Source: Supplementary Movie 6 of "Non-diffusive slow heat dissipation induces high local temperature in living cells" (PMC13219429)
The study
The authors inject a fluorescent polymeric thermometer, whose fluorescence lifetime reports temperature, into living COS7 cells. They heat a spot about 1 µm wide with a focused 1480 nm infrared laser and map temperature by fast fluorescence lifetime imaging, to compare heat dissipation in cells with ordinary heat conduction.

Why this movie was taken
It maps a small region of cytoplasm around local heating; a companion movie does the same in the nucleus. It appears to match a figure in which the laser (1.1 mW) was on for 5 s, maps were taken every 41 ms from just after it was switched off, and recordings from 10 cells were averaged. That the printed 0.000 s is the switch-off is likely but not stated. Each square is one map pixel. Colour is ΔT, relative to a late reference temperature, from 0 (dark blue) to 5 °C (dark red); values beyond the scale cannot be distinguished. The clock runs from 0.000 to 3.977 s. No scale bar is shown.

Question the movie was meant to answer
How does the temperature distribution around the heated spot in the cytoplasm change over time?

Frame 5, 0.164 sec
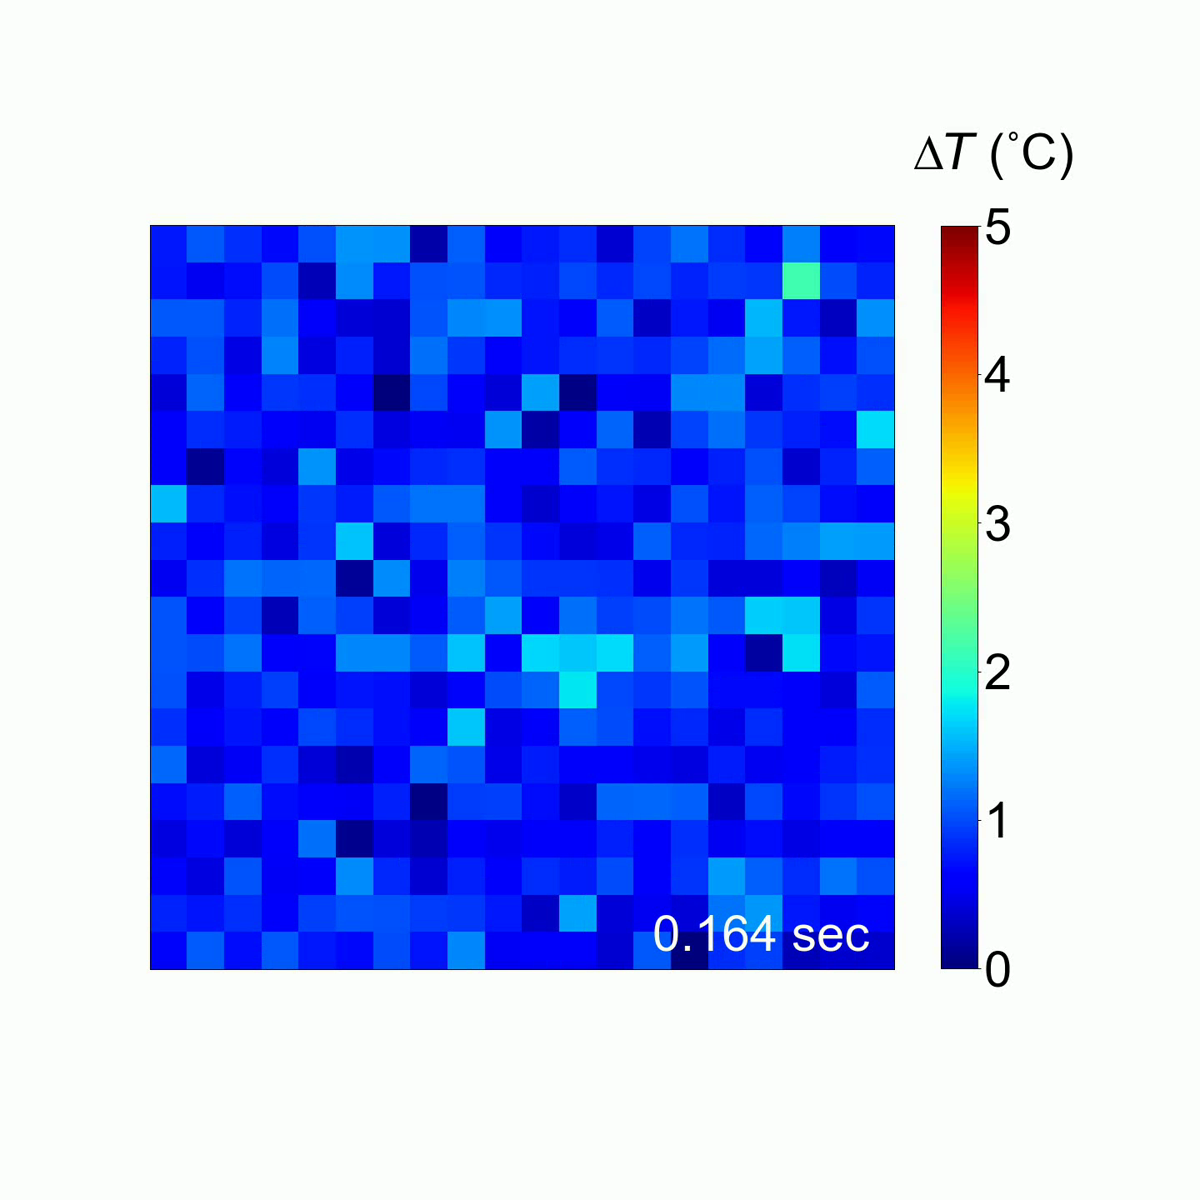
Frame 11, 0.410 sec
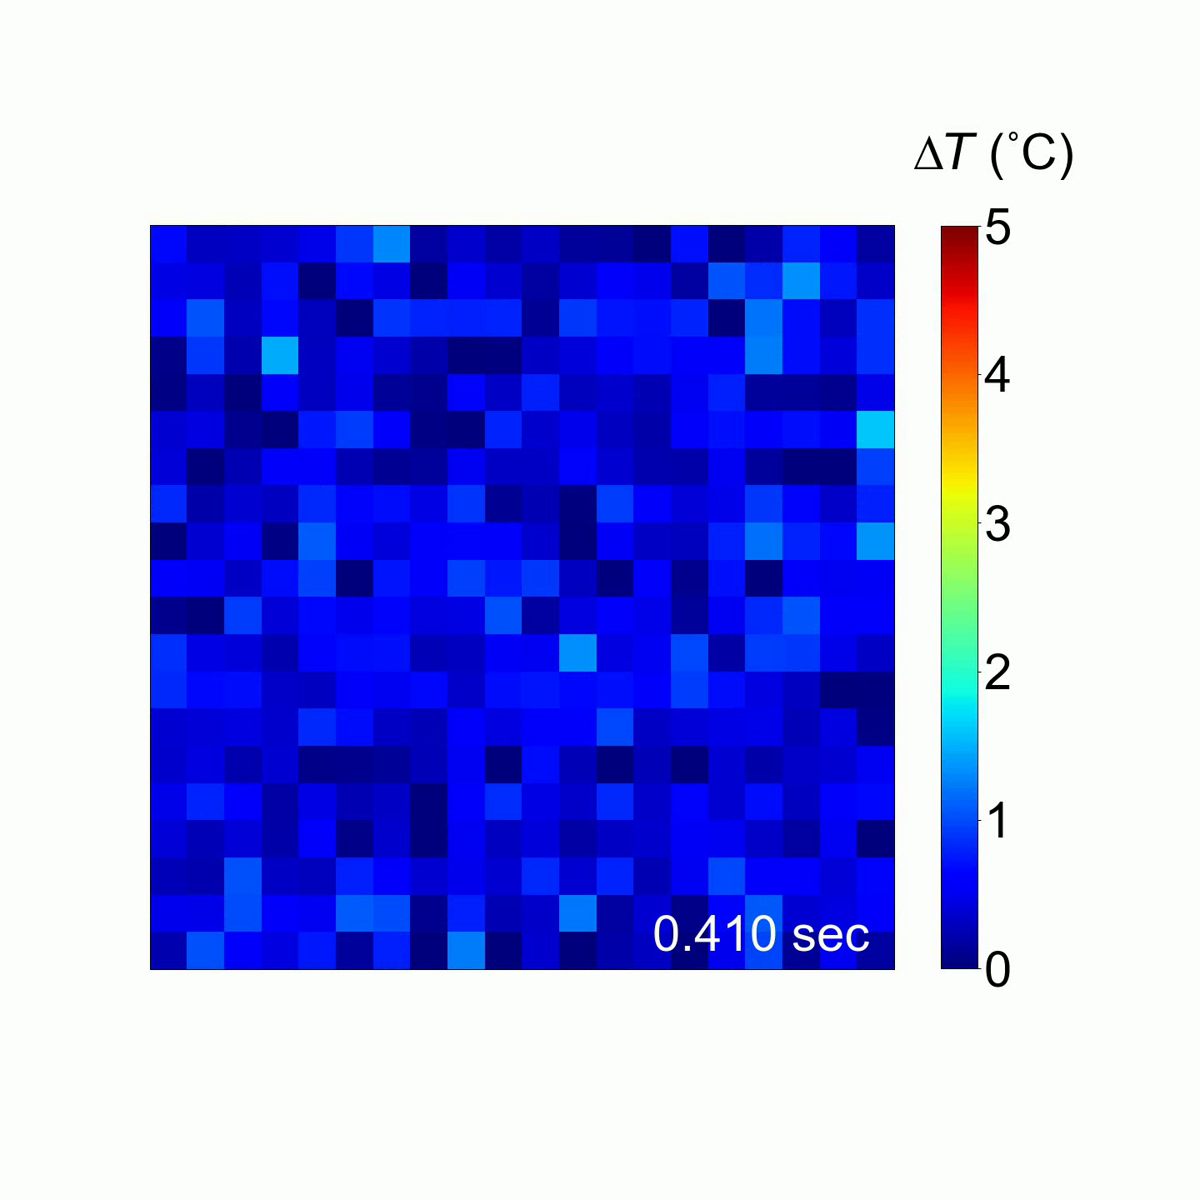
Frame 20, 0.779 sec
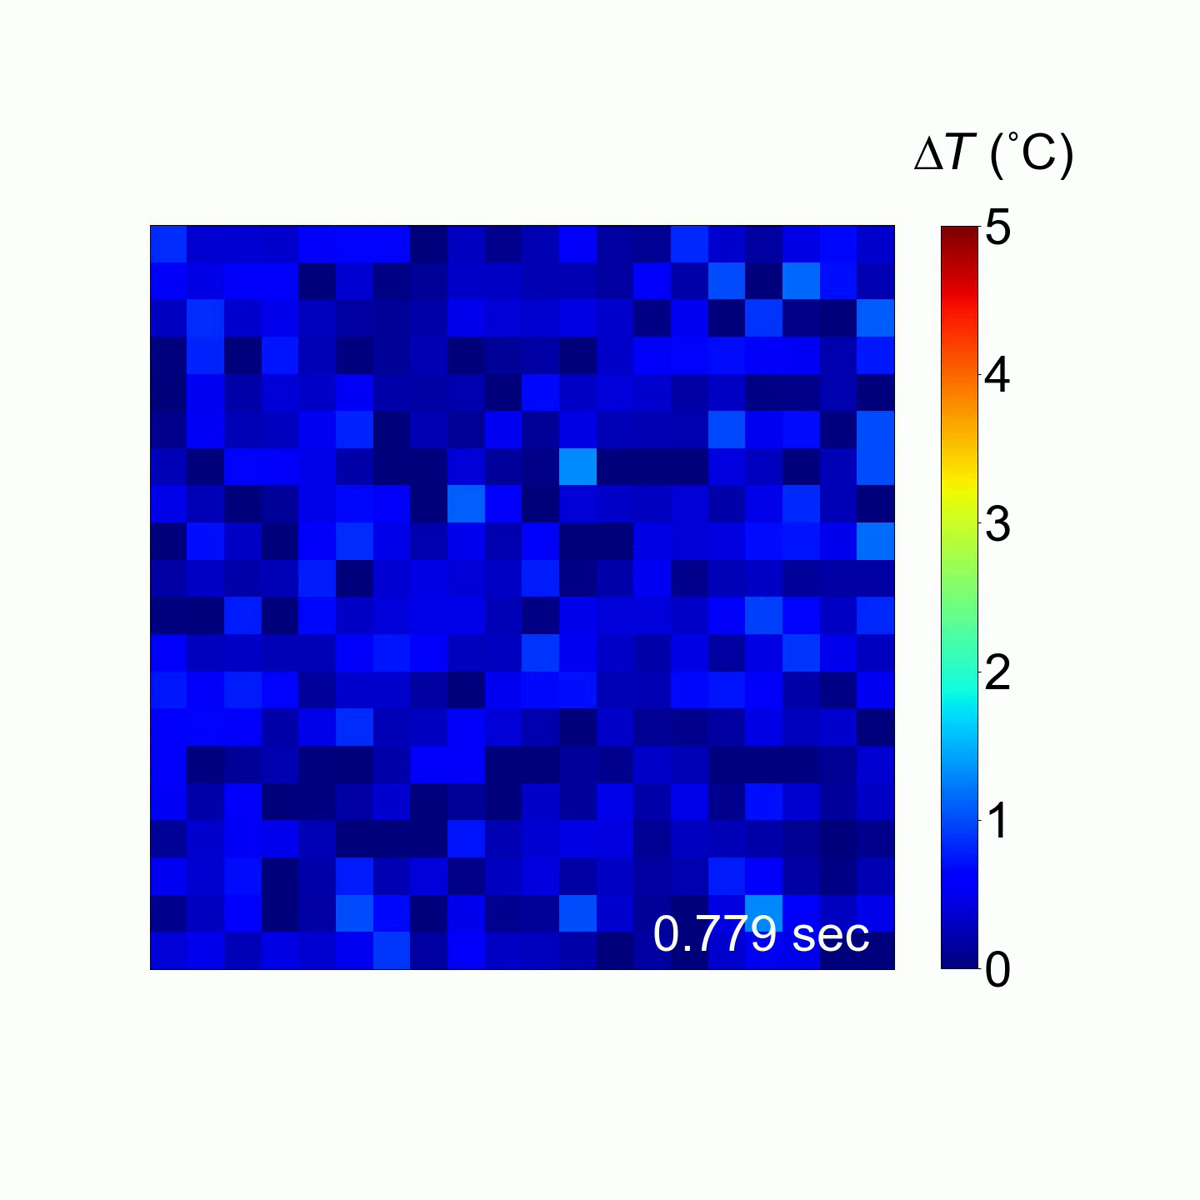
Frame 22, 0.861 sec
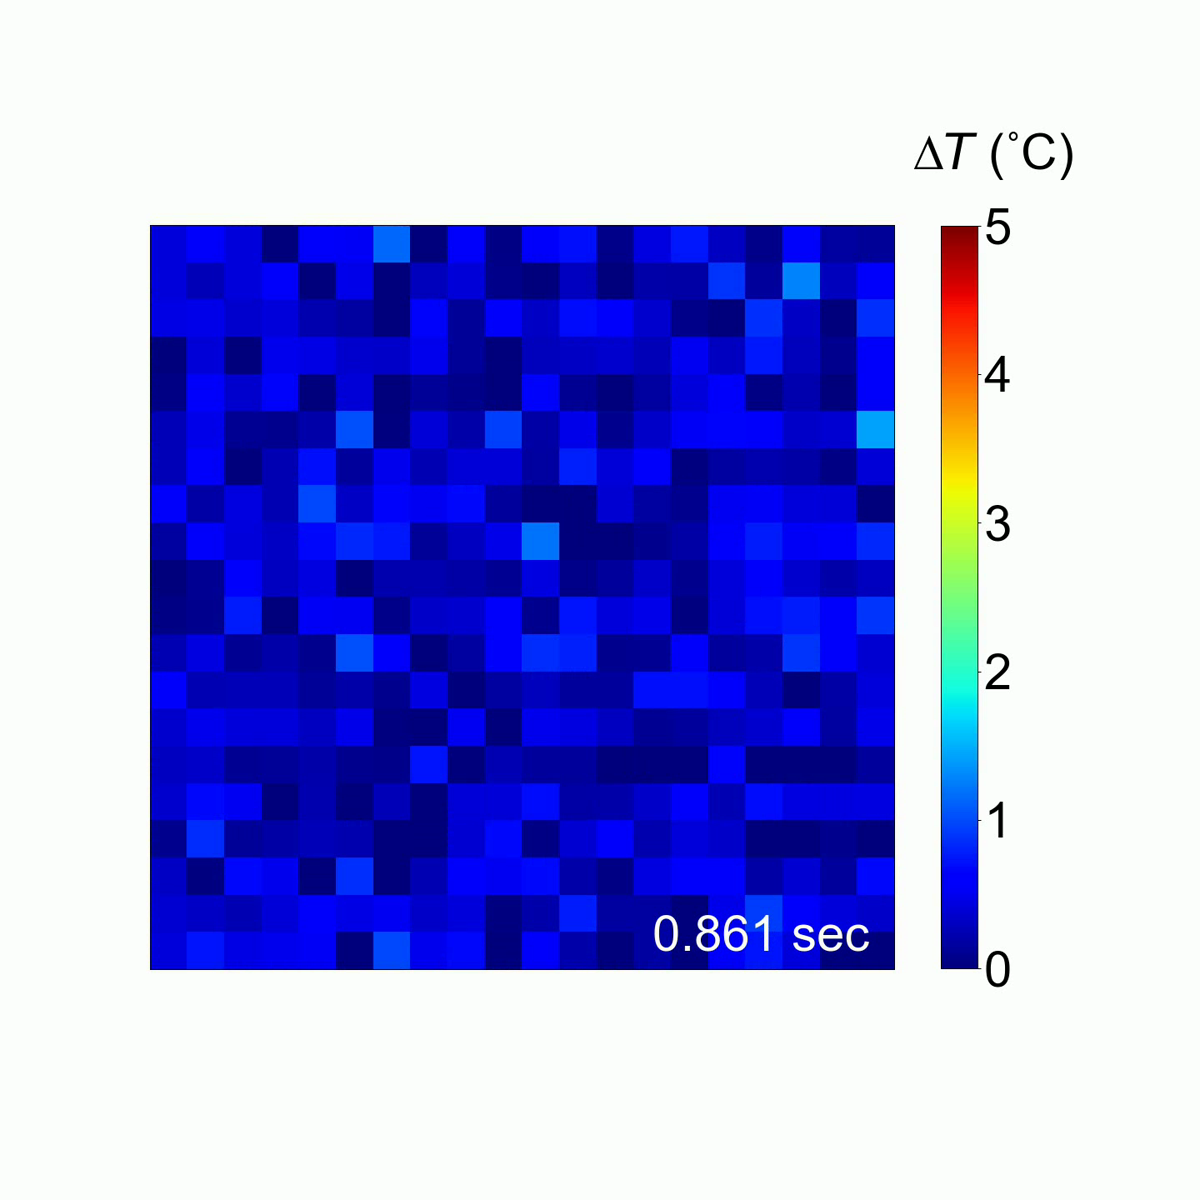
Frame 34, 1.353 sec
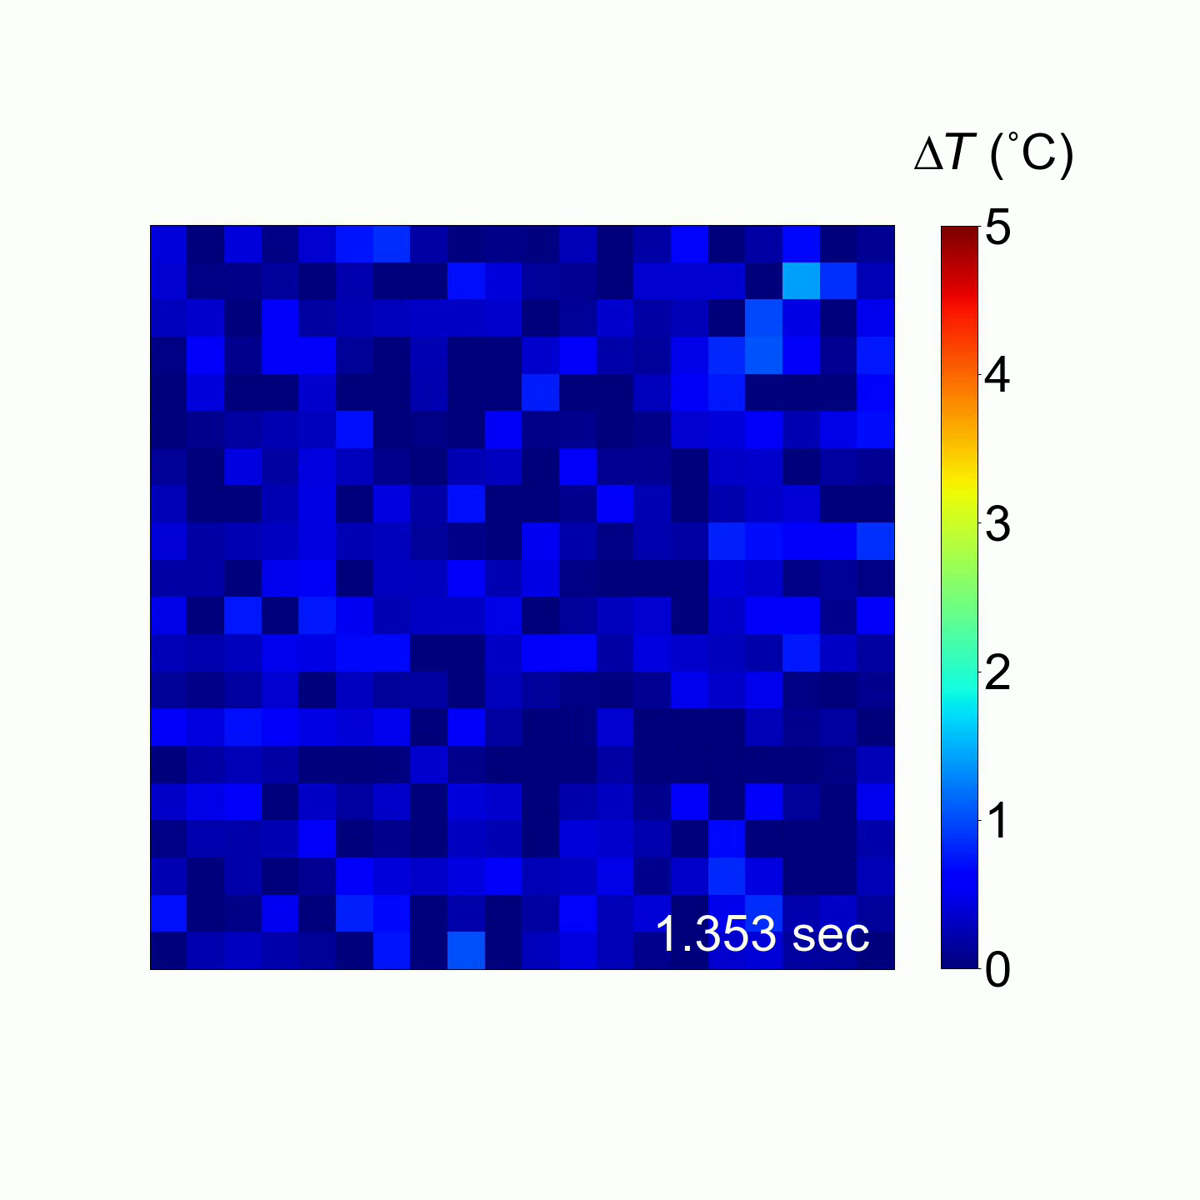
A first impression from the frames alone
The widespread tail looks about twice as warm as 1.1 mW could leave behind by conduction in water. Frames and notes: the typical cytoplasm reads about 0.8 °C at 0.164 s, 0.5 °C at 0.410 s, 0.35 °C at 0.779 s and 0.2 °C at 1.353 s. Established physics: after constant heating for 5 s, no arrangement of the same power in uniform water can leave a point warmer than a point source does. Inference: for 1.1 mW fully absorbed, I calculate upper limits of about 0.45, 0.25, 0.16 and 0.10 °C at those times. Real absorption is spread along the beam and glass conducts better than water, so the limits should be lower. Timing uncertainty of 41 ms cannot explain the gap at later times. Either the power, or the link to that figure, is different, the dish is insulating, or the thermometer overstates the residue through slow recovery, calibration, drift or clipping before averaging. This questions the notes' simple draining reservoir, at least in size.

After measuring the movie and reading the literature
Tail too warm for the stated laser power
In both local maps (cytoplasm and nucleus) the area around the heated spot stays about twice as warm as conduction from the stated laser power could leave it, but a simple heat model says it was also too warm while the laser was on, so a wrong power or temperature scale is likelier than extra heat held by the cell; this was not tested directly.

What could not be tested comes first: neither the laser power at the sample nor a dye-only dish can be measured from these movies, so the cause below is inferred.

What is seen: several micrometres from the spot, cytoplasm stays warm for over a second after switch-off. Medians are 0.78, 0.46, 0.32 and 0.21 °C at 0.164, 0.410, 0.779 and 1.353 s. A point source of 1.1 mW for 5 s in water could leave at most 0.44, 0.25, 0.16 and 0.10 °C. The first reader's numbers and limits hold. Zero-clipping, the late reference and a whole-frame clock error do not remove the excess. It is present in 2 of 2 local maps, cytoplasm and nucleus; each averages ten cells.

Does the cell hold extra heat? The tail roughly follows conduction's time course, to 0.03 °C with a free offset, though cytoplasm decays somewhat slower once the late reference is built in. More telling, the excess seems present before switch-off. Water absorbs this light over about half a millimetre (general knowledge), so a beam heats a long column. My simulation of the dish, with assumed dimensions, must be multiplied by 3.8 for heated periphery and 4.0 for tail in cytoplasm, and 3.6 and 3.8 in the nucleus. Other assumptions move these factors to between 2.0 and 5.6, and can part heating from tail. Liposomes in Fig. 3f, read by another dye, need about 3.7.

Evidence against one common factor: three whole-cell movies need 3.8, 1.7 and 2.6, and Movie 1 about 6 with strong drift. A power reading that is not proportional would fit Fig. 2d, where heating rises more than proportionally, but that is a guess. Methods do not say where power was measured. I put a scale error, in power or temperature, at 60%.

The source paper plots this tail (Fig. 5a) and calls it non-diffusive, comparing it with a 0.65 µm hot sphere (Note 5), without heat along the beam. With that heat included, conduction predicts longer tails after longer heating, weak area dependence and small tails in thin chambers. Movies 3-5 agree in direction (3 of 3) but more steeply than modelled, which leaves room for a slow cellular part.

Unexplained: the warm centre outlasts switch-off by 0.2-0.3 s, longer in the nucleus, where the model erases it within 41 ms. The paper reports this; a power error cannot produce it.

Verdict: observation confirmed. The doubt about power or thermometer is reasonable, but the excess does not by itself rule out a draining, conductive reservoir. Supplementary Figs 21 and 22d were read only as legends.

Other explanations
1. Heat stored by cell molecules and released slowly (paper's view), about 18% for the widespread excess. For: three dyes, dependence on heating time, faster relaxation reported in liposomes and vesicles; real tails depend on heating time more steeply than my model; cytoplasm decays a little slower than conduction. Against: excess already present during heating in 2 of 2 maps; the conduction model also gives dependence on heating time, weak dependence on area and a smaller tail in a 50 µm water chamber (10 µm disc: 4.8% at 0.137 s and 2.6% at 0.411 s, against 17.8% and 10.9% in a deep dish). 
2. Calibration overstating ΔT everywhere: about 12 of the 60% above. Against: agreement with rhodamine B in the paper. 
3. Slow recovery of the polymer thermometer: 5% for the wide tail. For: 13 ms response, first frame excluded by the authors. Against: seconds-long tail, other dyes agree. 
4. Heat-trapping boundary: 10%. A perfectly insulating floor doubles the limit and would about meet the tail. Against: glass-bottomed dish; insulation only below the coverslip still needs 3.1 for the tail, 3.5 for heating. 
5. Clipping, timing, late reference, wrong figure: 3%; tested, insufficient. 
6. IR absorbed in oil or objective: 4%; untested.

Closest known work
Nearest opened: PMC13219429 (source). Same tail, called non-diffusive; left as new are the check against stated power and a model with the extended beam. PMC11609584 (passages opened): review of IR-laser heating in live imaging; water absorption is the heat source, precise temperature measurement a prerequisite; the passages have no power check or seconds-long tail. PMC7242542 (not opened, abstract only): the 10^5 gap, an energy-budget objection of the same kind for metabolic heat, not for a laser. PMC10707128 (not opened, abstract only): local-gradient claims criticised on thermodynamic calculations. Peer review file names Song et al., Chem 2021, another slow-decay report (not opened). Only four searches; absence from print is weakly tested.

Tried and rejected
Clipping at zero, a 41 ms clock error and late reference as causes: excess stays. Low-conductivity cell layer (0.1 W/m/K, 4 µm): tail factor still 3.97. Insulation below coverslip: 3.08; 1 mm glass: 5.09. Liposome tail in Movie 1: post-heating values drift from -0.3 to -0.6 °C with frame noise 0.22 °C, so an expected 0.1 °C could not be seen; proves nothing. Whole-cell Movies 3-5, second frame after the heated one: 11, 24.5, 34.8% against modelled 15, 18.6, 24.5% at 0.137 s; frame timing uncertain, so only the direction is supported. One factor for all data: rejected (1.7 to about 6). Centre-periphery gap as conduction: rejected; 0.32 °C (cytoplasm) and 0.94 °C (nucleus) remain at 0.164 s where the model leaves under 0.1%. First attempt on Movies 3-5 failed on colour-bar location.

